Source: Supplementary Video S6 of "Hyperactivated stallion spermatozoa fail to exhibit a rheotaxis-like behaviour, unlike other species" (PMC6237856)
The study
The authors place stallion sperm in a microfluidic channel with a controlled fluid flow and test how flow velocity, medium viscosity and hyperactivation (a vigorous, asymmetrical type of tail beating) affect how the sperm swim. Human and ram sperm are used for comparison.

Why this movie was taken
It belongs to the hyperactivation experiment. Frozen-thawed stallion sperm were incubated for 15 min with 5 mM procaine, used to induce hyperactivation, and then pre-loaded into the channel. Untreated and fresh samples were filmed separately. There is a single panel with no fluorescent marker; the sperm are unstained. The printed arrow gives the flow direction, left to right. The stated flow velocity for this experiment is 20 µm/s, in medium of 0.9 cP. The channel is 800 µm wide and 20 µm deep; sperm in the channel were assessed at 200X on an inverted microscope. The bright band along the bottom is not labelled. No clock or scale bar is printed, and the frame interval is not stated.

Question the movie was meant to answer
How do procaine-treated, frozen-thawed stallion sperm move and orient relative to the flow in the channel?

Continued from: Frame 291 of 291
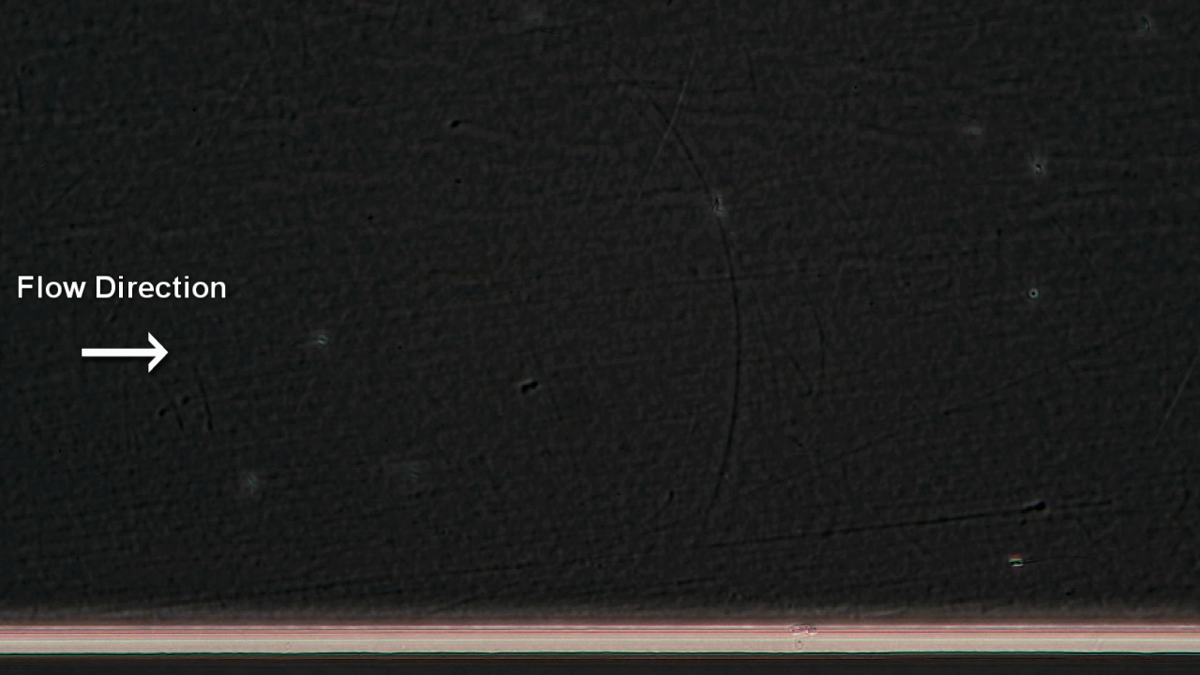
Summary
Each sperm propels itself with dynein-driven flagellar bending, while the stream carries it down the channel and shear can rotate it. In other studies, a steady beat near a surface lets shear turn sperm upstream (PMC4031982, PMC4804285); a strongly one-sided beat turns them in tight circles (PMC13187331). No clock is shown, so times are frame numbers.

At frame 1 the sperm are scattered without a common heading. From the first frames, several throw their tails into deep, one-sided arcs and begin to circle. First laps close around frames 35–45, and the steadiest cells lap about every 27–50 frames, in loops narrower than a sperm is long. Cells therefore gain a little ground, lose it and cross the stream in opposite directions (frames 10–143), because they are at different phases of their loops. Three clear circlers turn counterclockwise and have left downstream by about frame 126; three others turn clockwise, two of them throughout, completing seven to eight laps. The stiff, aligned sperm is carried out of view by about frame 160. One sperm beside the side wall, probably stuck, stays put.

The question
The movie answers most of this. The sperm turn, swing or circle, and are carried downstream without sustained upstream orientation or progress: no sperm followed for long ends upstream of its start. Deep, same-sided bends support hyperactivated motion (frames 3–5, 18–38, 84–114). Upstream gains are the upstream arcs of loops and reverse within a lap (frames 46–62, 100–143). Orientation is transient: one sperm points downstream at frame 46, another arrives facing upstream near frame 220 and ends facing downstream. The aligned sperm faces upstream yet drifts, and shows no beat. This movie alone cannot attribute the failure to procaine. The companion movies support it: untreated frozen-thawed sperm in the channel swim upstream (Video S1), and without flow untreated sperm swim long arcs while treated ones spin in tight rosettes (Videos S2, S3). Tight circling therefore does not need flow. Swimming depth is unknown, so a small upstream bias remains possible.

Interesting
First, the circlers turn in both senses: three counterclockwise (frames 1–126), three clockwise, and one late counterclockwise newcomer (frames 217–291). Beat chirality at a single surface would favour one sense, so some may swim at the floor and others at the roof, or lie on opposite faces. I am sure of the two senses, unsure of the cause. Focusing on floor and roof in turn, with and without flow, would separate these.

Second, the counterclockwise circlers drifted faster and left early, while the clockwise ones lingered. Circling alone therefore does not keep a sperm in view; slow flow near a surface probably does. Passive-looking objects also differ several-fold in speed, which points to depth. Three-dimensional tracking with tracer beads would separate depth from thrust.

Third, the sperm behave unequally: some lap tightly, some drift along gentle curves while beating, and a few keep a rigid pose. Uneven procaine response or freeze-thaw damage could explain this. I am fairly sure of the difference, unsure why. Single-cell calcium imaging with a viability stain, in fresh and thawed samples with and without procaine, would test it.

